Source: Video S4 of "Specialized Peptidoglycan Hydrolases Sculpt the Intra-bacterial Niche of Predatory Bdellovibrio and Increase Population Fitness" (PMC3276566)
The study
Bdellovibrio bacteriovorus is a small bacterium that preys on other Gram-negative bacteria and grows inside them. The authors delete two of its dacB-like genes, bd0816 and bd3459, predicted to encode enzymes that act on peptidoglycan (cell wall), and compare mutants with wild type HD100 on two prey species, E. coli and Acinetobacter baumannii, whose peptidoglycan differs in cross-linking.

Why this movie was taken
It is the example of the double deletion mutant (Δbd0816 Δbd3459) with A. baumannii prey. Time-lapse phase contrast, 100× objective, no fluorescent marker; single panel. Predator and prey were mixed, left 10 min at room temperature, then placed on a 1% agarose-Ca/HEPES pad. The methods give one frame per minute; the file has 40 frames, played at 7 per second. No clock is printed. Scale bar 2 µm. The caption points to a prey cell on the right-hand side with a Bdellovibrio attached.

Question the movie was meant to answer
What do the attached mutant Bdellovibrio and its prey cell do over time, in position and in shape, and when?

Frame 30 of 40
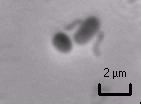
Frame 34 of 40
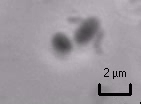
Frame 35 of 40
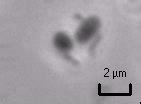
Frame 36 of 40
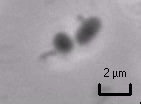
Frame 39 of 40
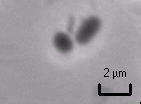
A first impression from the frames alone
The predator turns from lying along the flank to standing out from it just as its visible length starts to fall. Seen: through frame 33 the roughly 1.0-1.1 µm body lies at a shallow angle to the prey surface. In frame 34 its outer end swings about 0.6 µm away from the oval cell, and in frames 35-37 only a short stub projects steeply from the same site. All earlier pivots were smaller and were not followed by shortening. Inference: alignment of the body with a finished pore could be a distinct step between long attachment and entry, or the first pull inward could force the body upright. Caveat: focus changes abruptly at frame 34, so a disturbance, or tipping out of the focal plane, could contribute to both the swing and the apparent shortening.

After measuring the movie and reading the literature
One attached predator swings outward while entering prey
After at least 32 minutes lying along its prey, one mutant Bdellovibrio swung its free end outward within one one-minute interval as its visible length began to fall, but none of the five entries measured in the paper's other opened movies shows a comparable jump, so it is not a general step of invasion.

What cannot be settled comes first. This is one event in one cell, filmed once a minute in one plane. Cause and effect cannot be ordered, entry is not proved by any marker, and no second mutant entry into Acinetobacter is available. The test that could be run, repetition, went against a general step: 0 of 5 other entries measured show a comparable jump.

What is seen is solid. A Bdellovibrio lacking two wall-cutting enzymes is attached to the prey's flank from the first frame, its body bent back along it. For 33 frames the free end stays within 0.33 µm of its mean position and moves at most 0.37 µm per frame. It then jumps 0.70 µm, and its angle to the prey axis goes from 21° to 63°, then 91°, 105° and 114°. The prey pair does not rotate. Focus does affect the angle (r = -0.77) and changes abruptly at frame 34, but equally blurred earlier frames read only 31-42°.

The first reader's timing needs one correction: visible length already falls from 1.08 to 0.86 µm in frame 34, so the turn and the shortening begin in the same interval. The stub shrinks at one site to 0.22 µm and its darkness falls tenfold, which favours entry over tipping, though tilt at frames 34-35 is possible. A free rod appears in frame 38; a very faint stub beside it argues against detachment.

A bent body sliding in along its own path would also change angle. That suits S1, largely S3, and S5, which does turn as it shortens. It does not suit this movie: the earlier path averaged 11-49°, while the remnants in frames 35-37 stand at 77° or more for every base tried. In S2, wild type on the same prey, the predator never stands up; S7 holds its angle until only a short stub is left. Figure 3 shows two more series without an obvious swing.

So the interpretation is only partly supported. Standing upright is not required before entry. That the first inward movement re-aimed this body is plausible, but a nudge is a live rival: a second predator shifted and left in the same minutes.

The source paper reports the entry and its durations, not the turn. The nearest paper, PMC11003981, proposes a pivoting turn during entry, and PMC8938487 a curved, glancing path. What remains new is a single measured swing.

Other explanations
1. Disturbance first (about 0.23): a second predator on the right flank (frames 30-35) shifts at 34-35 and is gone by 36; swimmers pass in 33 and 35; focus jumps at 34. For: timing. Against: the turn continues over frames 35-37, and earlier visitors and refocusing gave no such swing.

2. Out-of-plane tilt mimicking shortening (about 0.14). For: dark signal drops only 2165 to 1934 while the chord falls 0.86 to 0.61 µm (frames 34-35). Against: signal then falls to 227 without a dark end-on dot.

3. Detachment, the free rod of frames 38-40 being the same predator (about 0.08). For: it appears beside the site as the stub vanishes. Against: gradual shrinkage at a fixed site, and a faint stub together with the rod in frame 38. That residue is only 7 px at the stricter threshold.

4. A bent body sliding in along its own path. Fits S1, largely S3, and S5 (at 0.66 µm visible, 110° against 115° on the earlier path). Fails for frames 35-37 here, so it is rejected as sole cause in this movie.

5. Mutant-specific feature: cannot be tested. One mutant E. coli movie has no comparable jump, and no second mutant A. baumannii movie exists.

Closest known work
Nearest: PMC11003981 (opened). It proposes that adhesin Bd0875, often on one side of the predator, is a pivot point and that entry may need 'a kind of turn'. Same: a turn about the entry site. Differs: fluorescence localisation plus hypothesis; no body angle against visible length in the passages read. What is left as new is one measured outward swing at the onset of shortening, unreplicated.

PMC8938487 (opened): curved predators enter faster than straight ones; proposes a curved, glancing trajectory. Same: entry geometry matters. Differs: times, not outside angle, in the passages read.

PMC10482364 (review, opened): narrow entry pore; the means of moving inward is called enigmatic. No swing in the passages read.

PMC10225642 and PMC2797640, both opened by keyword: nothing on a change of body angle.

PMC4237445 (abstract only, a check, not opened): pili as a candidate force.

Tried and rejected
A strict-threshold segmentation lost the base of the body in blurred frames; replaced by tip position relative to the prey pair. Drift, prey rotation and duplicated frames rejected. Focus as sole cause rejected by equally blurred frames. Sliding along the old path rejected here but not for S1, S5 or, largely, S3. A general alignment step rejected: 0 of 5 other entries.

Correction to my first draft: S5 and S7 had been judged by eye as showing no turn. Measured, S5 does turn, 121° to 110° to 84° as length falls 0.97 to 0.66 to 0.36 µm, but 110° fits its earlier path and the last value depends on the base (24-134°). S7 stays at 159-179° down to 0.46 µm visible, then reads 149° and 135° on very short stubs.

Failed measurement: in S5, held frames 108-115, 122, 130 and 133 merged the two prey cells and their values and steps were discarded. In S1, S2, S5 and S7 each image is held 3-4 file frames, so file frames were not read as minutes.

